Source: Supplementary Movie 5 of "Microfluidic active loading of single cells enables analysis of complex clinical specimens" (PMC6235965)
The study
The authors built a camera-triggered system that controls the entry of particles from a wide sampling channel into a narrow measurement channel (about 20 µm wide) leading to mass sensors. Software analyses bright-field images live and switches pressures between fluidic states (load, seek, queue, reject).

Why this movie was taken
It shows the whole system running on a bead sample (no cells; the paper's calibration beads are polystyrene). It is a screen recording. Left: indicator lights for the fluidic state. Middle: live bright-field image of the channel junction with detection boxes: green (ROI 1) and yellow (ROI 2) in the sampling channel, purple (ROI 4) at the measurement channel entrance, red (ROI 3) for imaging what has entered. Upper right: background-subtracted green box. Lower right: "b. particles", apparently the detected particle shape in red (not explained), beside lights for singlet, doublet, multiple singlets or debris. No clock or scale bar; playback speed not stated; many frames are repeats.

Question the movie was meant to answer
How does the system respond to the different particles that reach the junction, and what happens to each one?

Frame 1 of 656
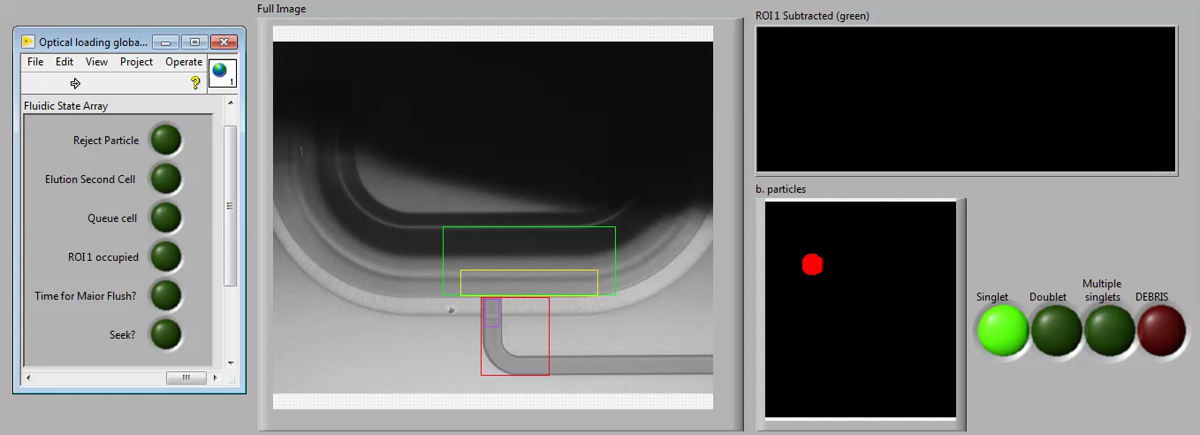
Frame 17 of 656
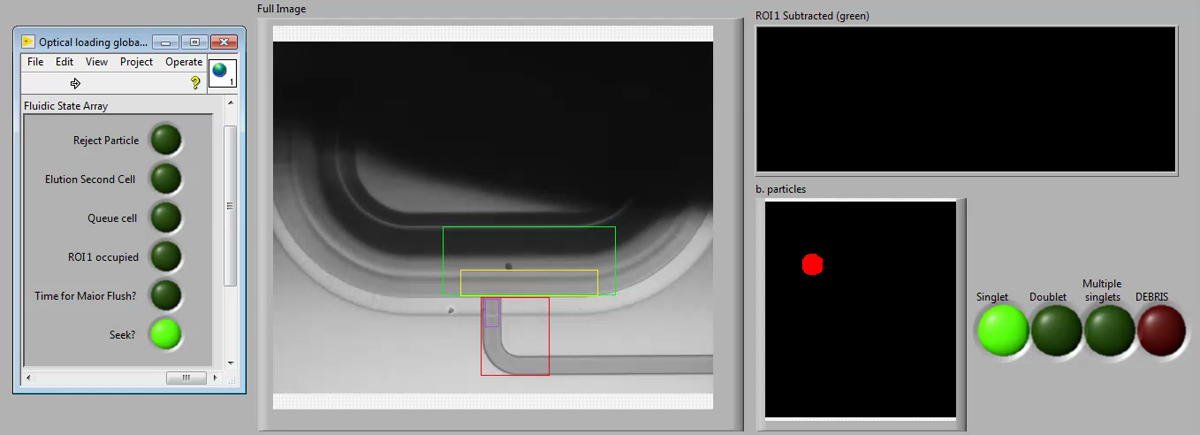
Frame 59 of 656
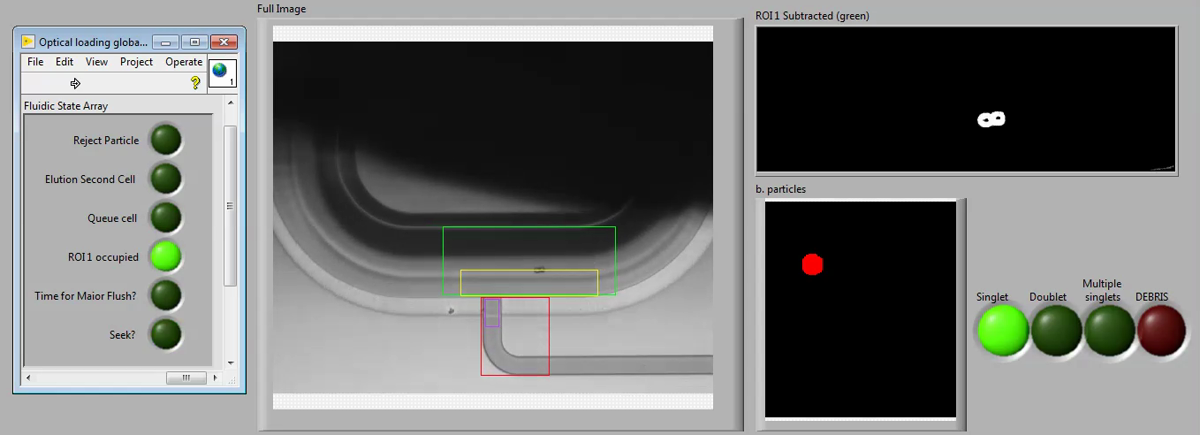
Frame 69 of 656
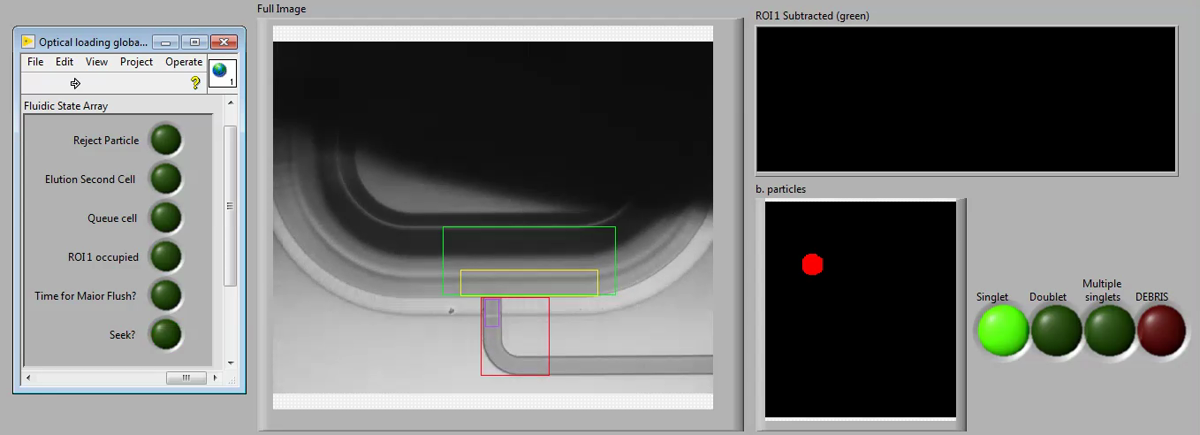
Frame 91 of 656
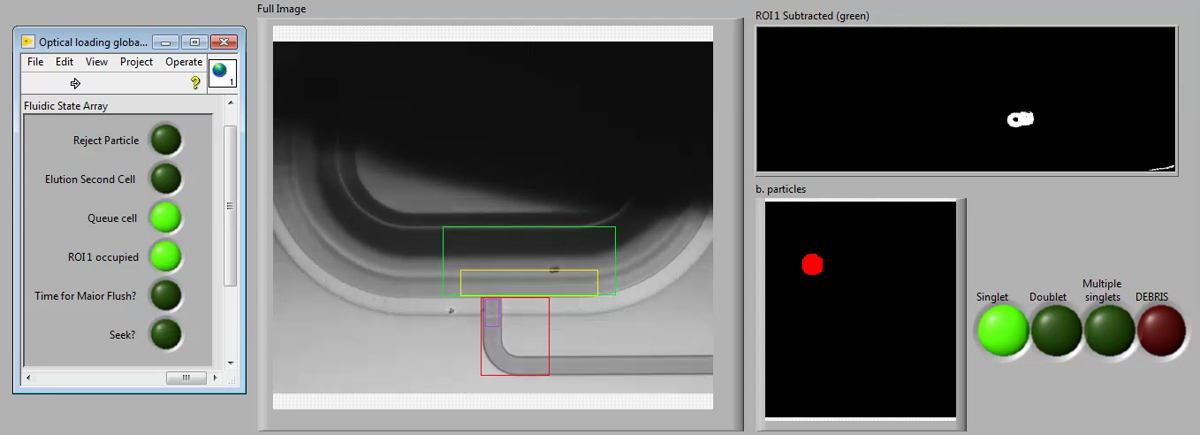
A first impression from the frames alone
A bead doublet seen end-on can have the outline of a single bead. Frames: at 17 one compact dark particle sits in ROI 1. The subtracted view at 19, which lags and matches the frame-17 position, shows one solid round blob about as large as the later single beads (318 to 356). By 19 the live view shows two beads side by side near the same place, with no other particle in view. Inference: the pair briefly lay along the optical axis and rotated. An outline-only test would have called that pose a singlet. The blob has no pale centre, unlike most single-bead outlines, so internal contrast might separate the two. At 263 to 265 the doublet lies along the narrow channel, so flow alignment may protect the real decision, but one entry cannot show how reliably.

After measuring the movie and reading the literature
Bead pairs flip upright and resemble single beads
In 2 of 19 complete outlines the software drew of stuck bead pairs, the pair was pointing at the camera and its outline fell within the range of single beads, although both cases came before the accept-or-reject decision and no wrong verdict was seen.

Can a pair of stuck beads look like one bead to a camera judging outlines? In this movie, yes: 2 of 19 complete software outlines of pairs fell within the area and side-ratio range of 38 single-bead outlines. One of the two sits exactly at the area limit. The outlines come from few particles, so this is not a rate.

Three things remain untested. No end-on pair reached the deciding image, the authors' thresholds are not given, and depth was not recorded.

At frames 9-15 a resolved pair arrives. At 17 one compact dark object is in the detection box, and at 19 a pair is nearby. One object was segmented at 15, 17 and 19. With frame 18 missing and the summed absorbance at 17 within the single-bead range, this episode alone leaves some doubt.

The second episode is stronger. From 249 to 255 a slow pair measures 11.7, 8.9, 10.4 and 12.1 pixels, and close-ups show the beads closing into one disc and reopening. Its summed absorbance at 251 exceeds every singlet position. An episode at 227-229 is partly hidden by a box edge, and 243 is only partly shortened.

The likely cause is ordinary tumbling of an elongated particle in shear, here towards the camera. The channel is 30 um deep and an estimated 13-14 um pair fits upright. The cause is inferred; wall contact or pressure switching is not excluded.

The published rule filters by area, fills holes and compares the sides of a bounding rectangle. The diagonal pair at 259 passes the ratio but not the area; the end-on pairs pass both. That they would be called Singlet is an inference.

The first reader's other ideas hold only in part. The missing pale centre is unreliable. Centre contrast was higher in 4 of 4 compact or near-compact views than in all singlets, but positions were not matched and side-on pairs can be nearly as dark. Flow alignment rests on 1 entry, which was lengthwise, called Doublet and rejected. The other four movies are animations.

The authors report 86% acceptance accuracy in clinical samples by manual review of the images. No discussion of end-on pairs was found. The nearest work opened, an image-based droplet sorter, already reports doublets read as single cells, mainly for another reason. What is new is a small, visible example of a known limit. Loading known doublets and comparing verdicts with mass would show its cost.

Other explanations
1. Different objects at 17 and 19 (about 4%; under 1% for 249-255). For: missing frame, 30 px displacement, absorbance at 17 within the singlet range. Against: one object per frame, pair already present at 13-15, centre contrast 0.41 above the singlet maximum 0.36, slow repeat.

2. Defocus, motion blur or codec blending (about 2%). For: fast seek flow, repeated frames. Against: blur along flow lengthens; the software's panel agrees with the live view; 251 is slow.

3. Pair separates and rejoins (about 1%). Against: no second bead in view.

4. Green-line masking could explain 227-229 (about 20% for that episode). It does not explain 251 or the outline for 17.

5. End-on pose caused by wall contact or pressure switching rather than shear (about 25%); not separable here.

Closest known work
Nearest: PMC7250914 (opened), image-based droplet sorting where doublets read as single cells help lower human-verified purity to about 85% from above 95% real-time. Same: doublets passing as singles in a projected image. Differs: blames mainly the droplet-boundary effect.

PMC8000912 (opened): review; doublets and rods tumble in the flow-gradient plane. Same: the rotation. Differs: no imaging classifier.

PMC13622468 (opened): separates doublets by eccentricity and radial moment. Same: shape gating. Differs: no orientation failure in the passages read.

Left as new: only the directly visible example, with counts, of a pair meeting single-bead area and ratio limits. Nine searches found no paper showing it. That a projection hides depth-stacked objects is general knowledge.

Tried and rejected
Contrast as a marker: centre contrast 0.41-0.54 in 4 of 4 compact or near-compact views against at most 0.36 in singlets, but the positions do not overlap (pairs y 266-277, singlets y 279-292), so place and focus are confounded. Side-on pairs also reach 0.45, so it is not specific to the end-on pose.

Missing pale hole: not specific; the side-on pair at 213 and singlets at 317, 349 and 353 lack it too. Centre-to-ring ratio: overlaps. Summed absorbance: 17 and 229 overlap with singlets.

My earlier statement that the 23x24 outline at 261 also defeats the test is dropped: it meets the box edge and was excluded as incomplete. At 257 the live view gives bounding ratio 1.0 but the software panel 1.27, so live-pixel ratios are coarse.

Flow alignment protecting the decision: 1 entry only; the pair was later diagonal in the bend (ratio 1.22 at 267, 1.10 at 273) and 10.8 px long at 277. Frequency of end-on poses: not estimated, since frames repeat and the number of distinct pairs is unknown. Pose recurring near x 520 on flow reversal (243, 251): too few points; it may mean these are one flip seen twice.

